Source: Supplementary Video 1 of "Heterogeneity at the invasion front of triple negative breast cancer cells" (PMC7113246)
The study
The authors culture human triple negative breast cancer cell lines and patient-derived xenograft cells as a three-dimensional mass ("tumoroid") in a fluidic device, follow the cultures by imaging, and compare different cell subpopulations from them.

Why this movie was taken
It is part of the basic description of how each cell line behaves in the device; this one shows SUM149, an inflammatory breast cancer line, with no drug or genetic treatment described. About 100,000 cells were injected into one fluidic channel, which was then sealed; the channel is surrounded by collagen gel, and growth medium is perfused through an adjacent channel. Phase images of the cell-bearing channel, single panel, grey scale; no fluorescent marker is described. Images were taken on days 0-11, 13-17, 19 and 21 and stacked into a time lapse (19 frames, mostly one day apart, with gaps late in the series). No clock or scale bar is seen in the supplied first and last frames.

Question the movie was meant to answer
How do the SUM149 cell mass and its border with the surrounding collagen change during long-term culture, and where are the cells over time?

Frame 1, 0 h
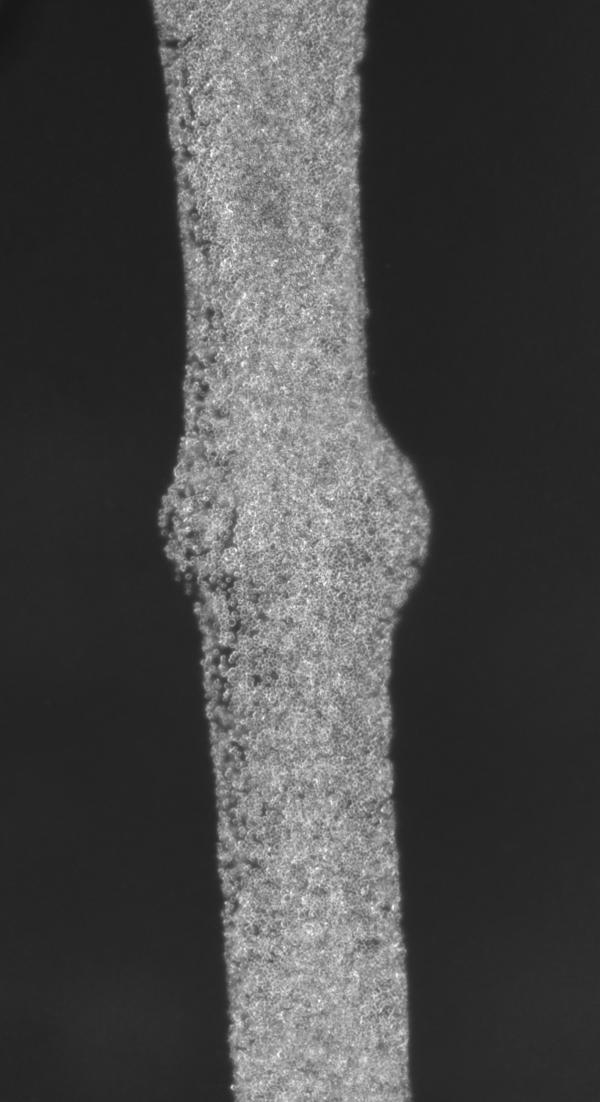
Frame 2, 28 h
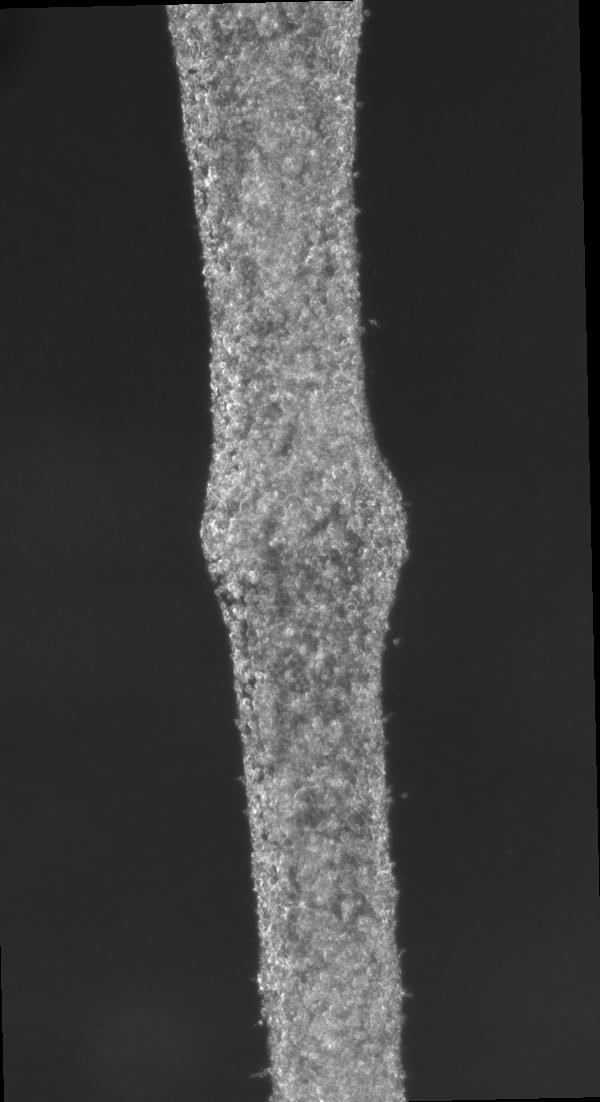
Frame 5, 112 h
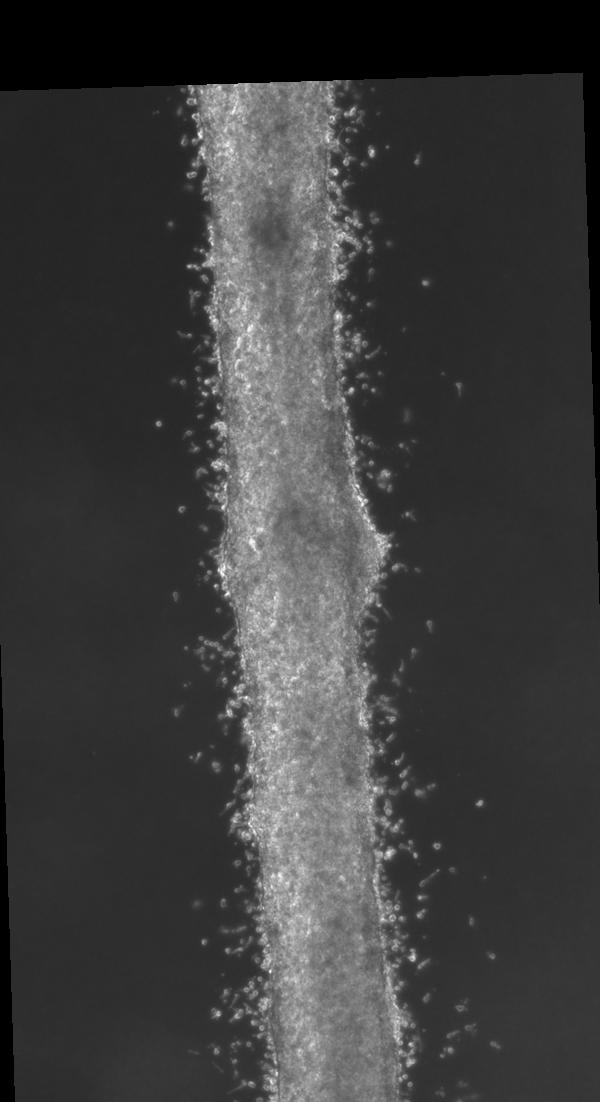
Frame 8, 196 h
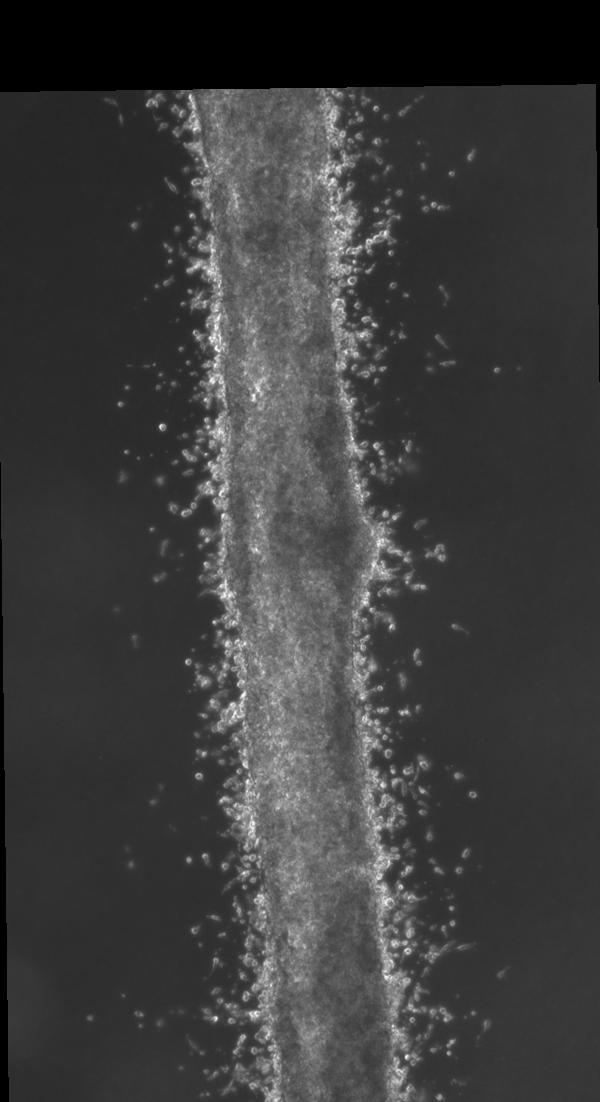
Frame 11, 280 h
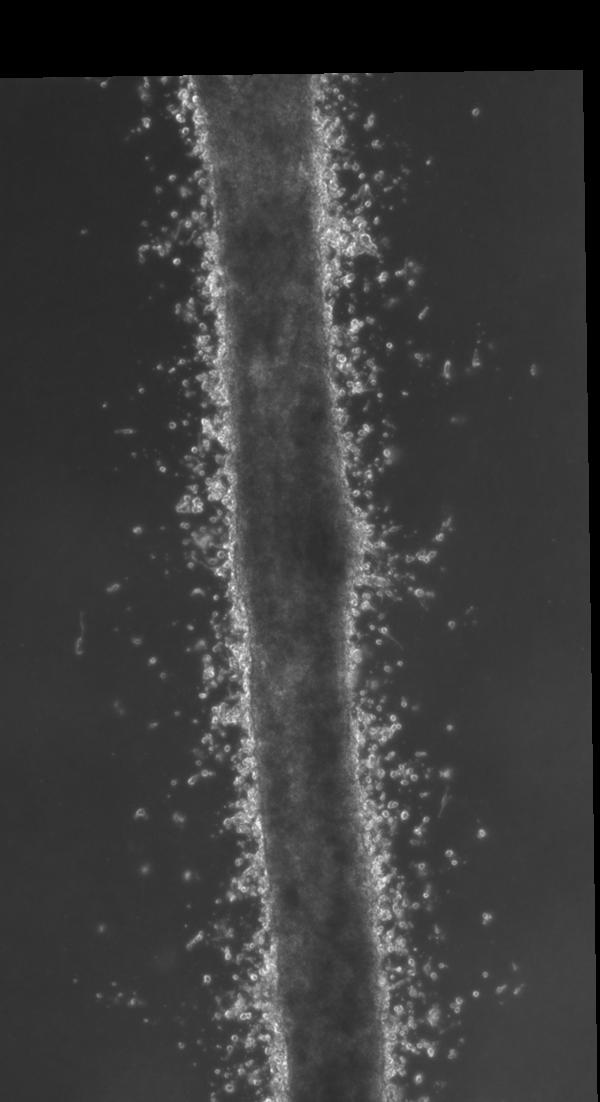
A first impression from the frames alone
For about two weeks the dense 'invaded' fringe may lie largely inside the space the mass vacated. In the frames the mass shrinks to about half its starting width by frame 12. By frame 14 the core plus the dense fringe on both sides spans about the width of the original straight channel. Only later (frames 17-19) does the dense zone clearly exceed it. If the collagen wall stayed put, much of the early fringe is cells left in or re-entering vacated channel space, and true entry into untouched gel would be limited to the sparse outliers until late. If the wall was pulled inward with the mass, the fringe is true invasion of strained gel. Several fringe cells hold position over days, so they are probably held in matrix rather than loose in fluid, but the matrix could be pulled-in or newly deposited. The notes leave wall position open without drawing this consequence for invasion depth. Registration to the mass limits the comparison.

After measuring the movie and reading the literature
Fringe moves inward with the shrinking tumour mass
The dense cell fringe around this shrinking breast cancer mass fits roughly inside the mass's original width for two weeks, but on days 8-11 cells on opposite flanks moved towards each other at least as fast as the mass narrowed, which speaks against a collagen wall standing still around a vacated space, although the first two days, when half of the narrowing happened, could not be tested.

What could not be tested comes first. No collagen or bead signal exists, and in this movie no gel speck could be followed on days 0-2, when 43 of the 83 px of narrowing occurred. Wall position in that period is unknown. All call budget is spent, so Fig 2, the Supplementary Dataset and Supplementary Figs 1-4 stay unopened.

The first reader saw that the shrunken SUM149 mass plus its dense fringe spans only the original channel width for about two weeks. For the bright band this is right: the mass narrows from 175 to 92 px by day 11, and core plus fringe reaches the original width at about day 17. For resolved cells it is not: 168 of 297 already lie outside the day-0 outline at day 7 and 202 of 390 at day 14, though crowding hides inner cells.

Footprint alone cannot locate the wall, so I asked whether fringe cells on opposite flanks approach each other as the mass shrinks, a comparison free of registration shifts. In 3 of 3 steps on days 8-11 they do, by 12, 9 and 8 px, while the core loses 19 px in all; block medians agree. Cells resting in a cavity with a fixed wall should not converge. Axial strain near zero and constant frame width argue against magnification change.

Several measurements limit this. Near-band convergence is within 2 px of zero in 9 of 15 measurable steps, mostly when the core is steady. Only 271 of 455 patches on days 8-11 fit one coherent field. On days 19-21 the fringe converges although the core widens slightly, and on days 16-17 it fails to spread although the core widens. Contraction within the fringe may therefore act as well as the core. That the cells are carried by collagen is an inference; its cause is untested.

In PDX1 a few specks approach during early narrowing, by about 7-9 and 20 px, and in PDX2 one feature per side approaches by only 2 and 4 px. Both take up less than the mass lost in at least one step, so an early gap, later filled, remains possible at about 30%.

The parts of the source paper read show and plot invasion without wall position. Inward pulling of collagen by tumour spheroids is known (PMC4896628; also). A static wall throughout is unlikely, and vacated space as the main source of the fringe is not supported. What remains is one culture of a known kind, useful as a caution that distances read from a retreating edge are taken in a moving frame.

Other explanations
1. Static wall with fringe in vacated space throughout (first reader): about 10%. For: bright-band footprint to d15; early steps untested; no net convergence in 9 of 15 steps. Against: 3 of 3 steps on d8-11.
2. Gap opens on days 0-2, is filled, and the filled zone then contracts with the mass: about 30%. For: PDX1 and PDX2 specks take up only part of the early narrowing (7-9 of about 26 px; 2 px in PDX2). A gap of up to 21 px per side would be a large part of the roughly 30 px dense fringe on d14. Against: smooth edge, almost no outside cells and no second wall line in frame 2, though a clear gel wall may be invisible in phase. Not excluded.
3. Cells crawling back in unison: about 5%; against, equal shift at all distances.
4. Magnification or registration artefact: under 5%; frame width constant, axial strain near zero in the key steps. Focus change or gel flattening not excluded.

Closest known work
Nearest: PMC4896628 (opened at passages): tumour spheroids pull collagen inward from seeding while cells invade. Same: inward matrix movement with invasion. Differs: spheroids, collagen imaged directly, hours to about three days. Left as new: the same type of inward motion inferred from fringe cells of one SUM149 culture in a moulded channel on days 8-11.
PMC11069407 (opened in part): glioblastoma spheroids, far-field matrix contracts before migration, shown with beads.
PMC13768457 (opened at passages): MDA-MB-231 spheroids, inward landmark displacement beyond 500 um, basement-membrane matrix.
PMC5589910 (opened at passages): parent device, 500 um channel in 1 mg/ml collagen; no mass shrinkage or wall motion in the passages returned.
One search on SUM149 and collagen contraction gave no direct match among titles and openings.

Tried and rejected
Gel-speck tracking in main frames 1-3: 0 matches, while the code found specks in PDX1 and PDX2. Blurred background blobs not used, plane unknown. Rim-peak separation fails as a width before frame 8. Patch tracking too sparse or incoherent for 1->2, 2->3 and 4->5. My first version said the fringe spreads whenever the core widens; the step values do not support that (17->18 spreads 4-6 px, but 16->17 does not and 18->19 converges), so it is withdrawn, with the claimed 'bouts and reversal'. It also gave axial strain within 0.5% for all steps; this is true of the key steps only.

